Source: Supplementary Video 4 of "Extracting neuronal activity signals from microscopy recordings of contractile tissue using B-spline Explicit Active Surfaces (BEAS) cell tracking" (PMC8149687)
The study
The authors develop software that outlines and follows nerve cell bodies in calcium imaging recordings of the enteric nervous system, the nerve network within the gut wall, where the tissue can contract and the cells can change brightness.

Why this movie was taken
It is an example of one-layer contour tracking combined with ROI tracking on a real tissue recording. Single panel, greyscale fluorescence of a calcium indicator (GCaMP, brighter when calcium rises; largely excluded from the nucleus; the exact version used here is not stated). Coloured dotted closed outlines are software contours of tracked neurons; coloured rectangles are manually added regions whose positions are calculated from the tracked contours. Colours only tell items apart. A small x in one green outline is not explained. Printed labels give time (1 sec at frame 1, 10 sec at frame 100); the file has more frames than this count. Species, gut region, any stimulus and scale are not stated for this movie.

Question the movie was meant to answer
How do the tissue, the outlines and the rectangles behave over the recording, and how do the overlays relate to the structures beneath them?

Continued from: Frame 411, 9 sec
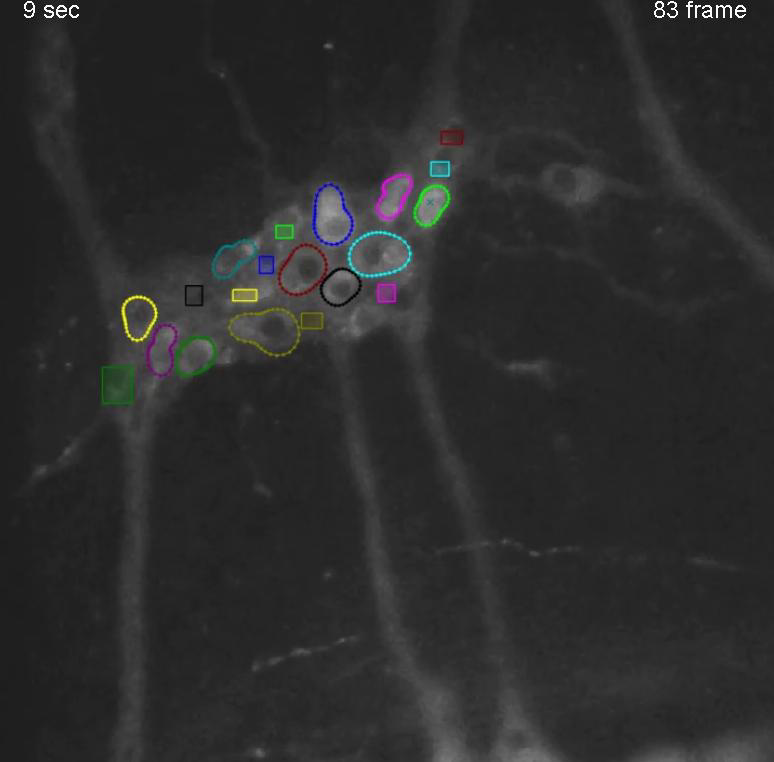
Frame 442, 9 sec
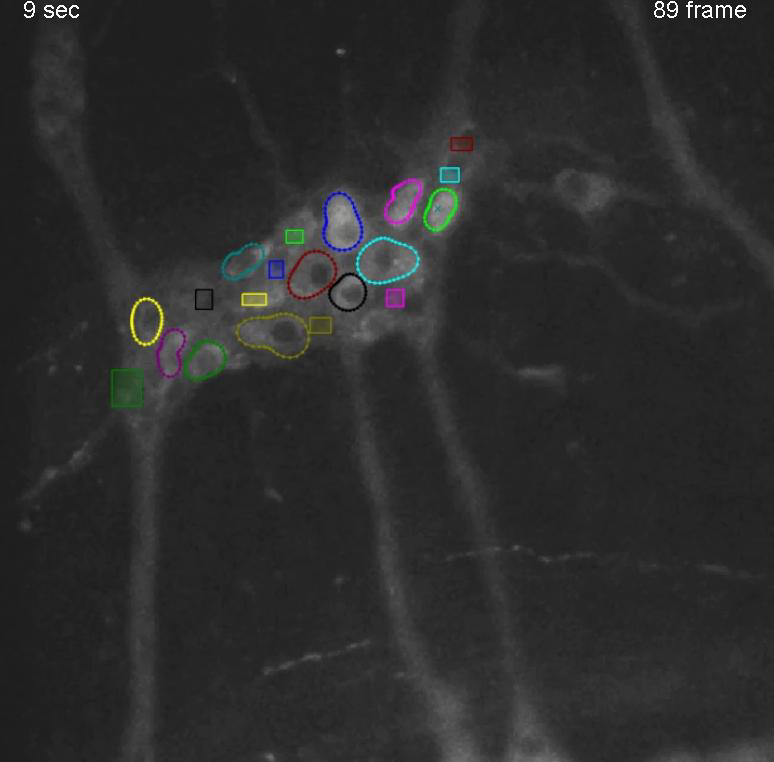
The gut wall hesitates briefly, then speeds up its return, mainly across the fibre bundles. The sideways shift is nearly uniform, while along the bundles the lagging end recovers about two-thirds as far as the opposite end. The bright structure at the field edge retreats further. A new muscle contraction opposing the first, or faster relaxation, could explain the acceleration; passive recoil alone would be expected to slow down as it nears rest.

The untracked soma's GCaMP continues to fall and has lost about a third of its rise, so its transient is decaying over seconds. No tracked soma shows a convincing rise. The soma in the distant bundle is coming back into the imaged field, so its reappearing nucleus is movement and not activity.

The rectangles keep their places. The narrow contour pinches and reopens, and the one at the lagging end switches between pear and oval, without matching changes in the cells beneath.

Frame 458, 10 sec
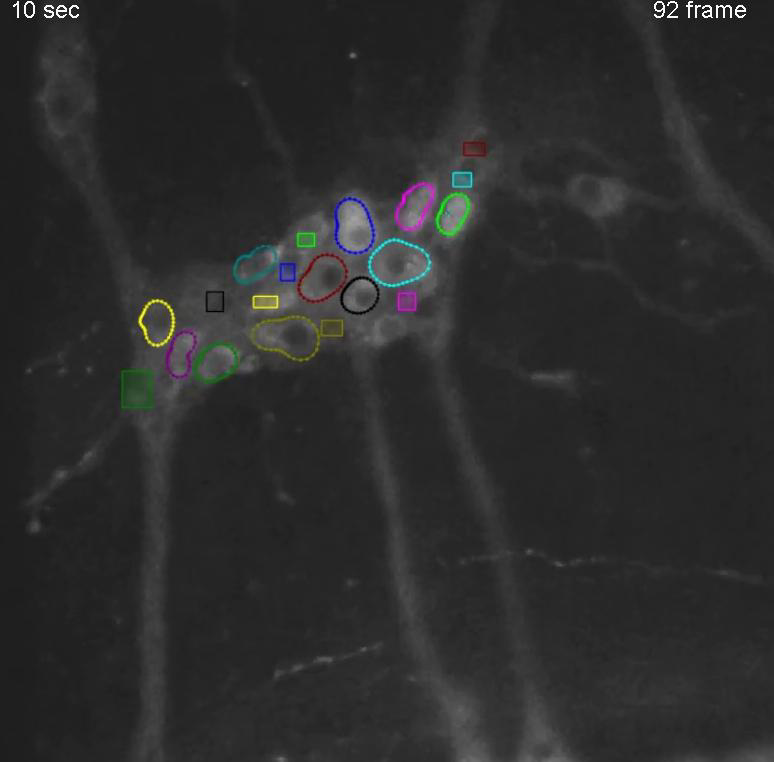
The gut wall returns the ganglion at its fastest pace of the recording, more than one and a half times the peak speed of the outward trip. The motion is almost entirely across the fibre bundles and fairly even, slightly smaller at the lagging end; along the bundles that end recovers only about half as far as the opposite end, or less. A return faster than the outward movement suggests an active pull, probably muscle contracting in the opposing sense, although sudden relaxation with elastic recoil is possible.

The untracked soma stays part-way down its GCaMP decay. The soma in the distant bundle shows its dark nucleus again because it has moved back into the field. The bright patches beside the large central neuron's nucleus look crisper, but the cell does not brighten, and no tracked soma shows convincing firing.

The rectangles keep their places. The contour below that neuron becomes pear-shaped then rounds out, while the one at the lagging end becomes indented, without matching cell changes.

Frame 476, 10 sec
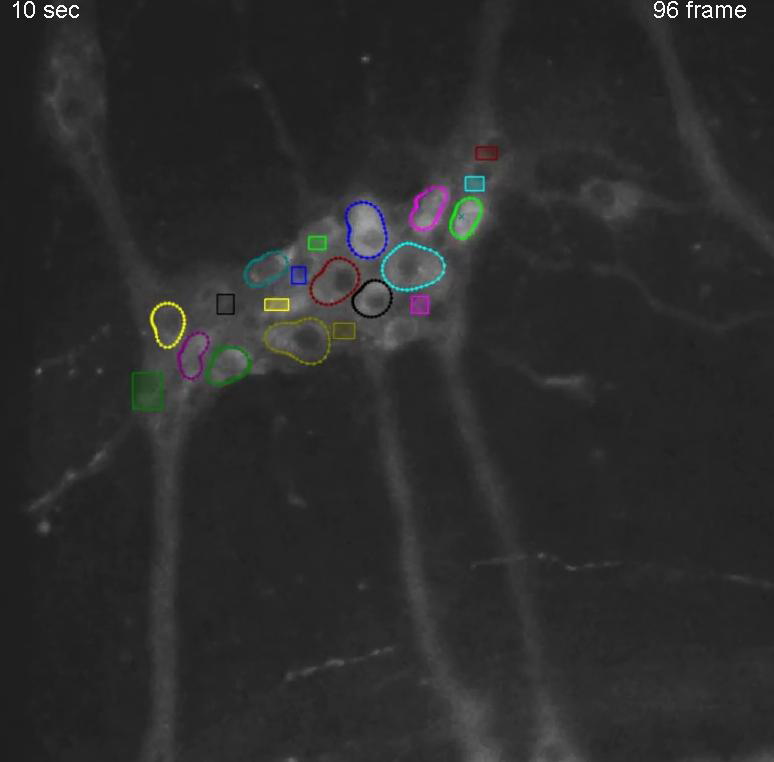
The gut wall keeps returning the ganglion quickly, now a little below its peak speed. Along the fibre bundles, the lagging end recovers about half as far as the end nearest the isolated soma, and it also returns slightly less far sideways, so the ganglion is still turning back toward its original angle. Uneven smooth-muscle shortening or relaxation explains this better than drift alone, since drift would carry every cell equally.

The untracked soma has stopped dimming and brightens a little near the end, but several other cells are brightening slightly too as the tissue comes back, so this is not clear firing. No tracked soma shows a convincing GCaMP rise, and the bright patches beside the large central neuron's nucleus keep a steady brightness.

The rectangles follow the local motion, moving less at the lagging end. The contour at that end widens then narrows to an egg shape, and the one below the large central neuron becomes pear-shaped then rounds out, without matching cell changes.

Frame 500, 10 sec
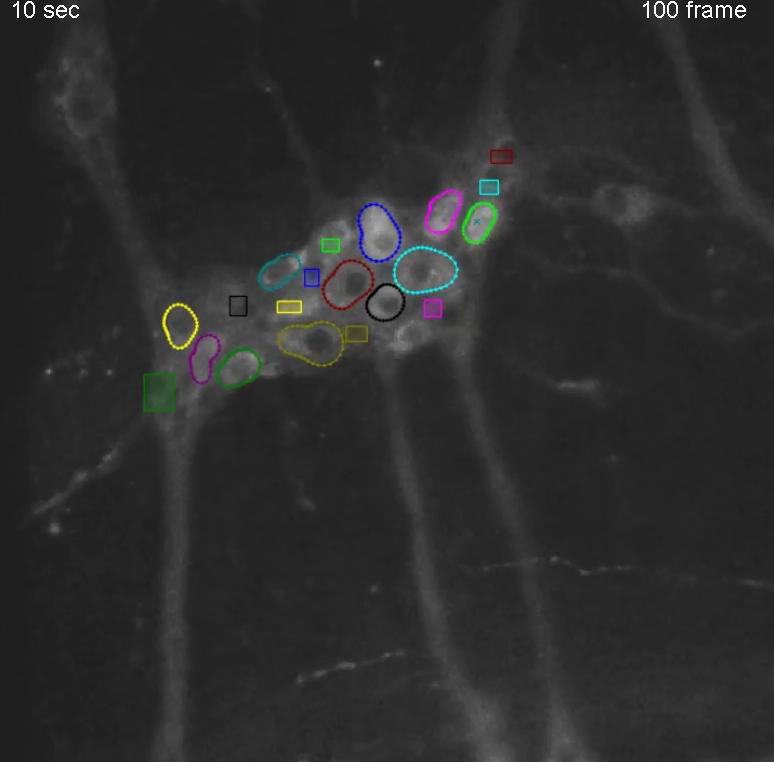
The gut wall has brought the ganglion back across its fibre bundles to about where it began, slightly past it at the end nearest the isolated soma, and the movement is slowing. Recovery along the bundles is only about 60 per cent complete. The lagging end returns less in both directions, well under half as far along the bundles as the opposite end. The slow excursion and faster return fit smooth muscle pulling and then releasing or being opposed, possibly with some bulk drift.

The untracked soma brightens again by about 5 per cent, but several neighbouring somata do the same as they return to this part of the field, so position, not calcium, probably explains it. No tracked soma shows convincing firing.

The rectangles keep their places among the cells. The lagging-end contour varies between pear and oval, and a lobed contour near the opposite end smooths out, without matching cell changes. Position is therefore followed more reliably than cell shape.

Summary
Enteric neurons, packed in a ganglion and linked by fibre bundles, normally help drive gut muscle, whose contractions in turn deform them. Here the gut wall carried the ganglion out and back in about ten seconds. The outward movement began mostly along the bundles and became mainly sideways. The sideways shift was nearly uniform, but the end nearest the isolated soma moved almost twice as far along the bundles as the other, tilting the ganglion by about five degrees. Movement along the bundles turned back at about 5 sec and the sideways movement about a second later. The return was fastest near 9 sec, more than one and a half times the peak outward speed. By the end the ganglion was back at its sideways starting position, about 60 per cent of the way back along the bundles, and more than half of its tilt was undone. Smooth-muscle contraction and relaxation probably caused this, with some drift possible. No tracked soma showed a convincing GCaMP rise. One untracked soma did: about 7 sec in, during the return, its whole body brightened by about a fifth within half a second, then decayed slowly. Cells also dimmed slightly while displaced and recovered on return, so slow brightness changes follow position.

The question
Partly answered. The tissue moves out (printed frames 1, 27, 51) and back (83, 100), and the contours stay with the same neurons through the reversal. The rectangles keep nearly constant offsets from neighbouring cells, moving less at the lagging end, so they follow local deformation. They do not turn with the tissue and remain estimates between tracked cells. Shape is less reliable: the narrow contour pinches in frame 27, and the bilobed one shrinks around its nucleus in frame 51 and is two-lobed again by 83, without matching cell changes. The only clear calcium event lies outside every contour and rectangle, so the movie cannot show whether calcium signals are recovered accurately.

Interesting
The two directions turned about a second apart, so the ganglion followed a loop. It also ended about 4 per cent longer than it began, a stretch present by 6 sec that did not recover with the tilt. Two muscle layers with different timing could explain the loop; drift or an unfinished cycle could too. The loop is clear, its cause uncertain. Longer recordings with labelled muscle and a fixed reference, with and without nifedipine, would test it.

The tracked somata stayed without clear GCaMP rises while being sheared, but the untracked soma fired about a second after the movement turned. In mouse gut, a minority of myenteric neurons respond directly to ganglion deformation, mostly while it is changing (PMC3388088). This cell could be one of them, be driven synaptically, or be glia; one event cannot decide. Repeated controlled stretch with synaptic blockade and a calcium-insensitive marker would separate these.

Two bundles widen toward a brighter structure that enters by 3 sec, is most exposed at 5 to 6 sec and has mostly left by 10 sec. Near it, a dark-centred round body within a bundle could be a soma, so this may be a neighbouring ganglion. I am moderately confident. Wider imaging with neuronal HuC/D staining would test it.

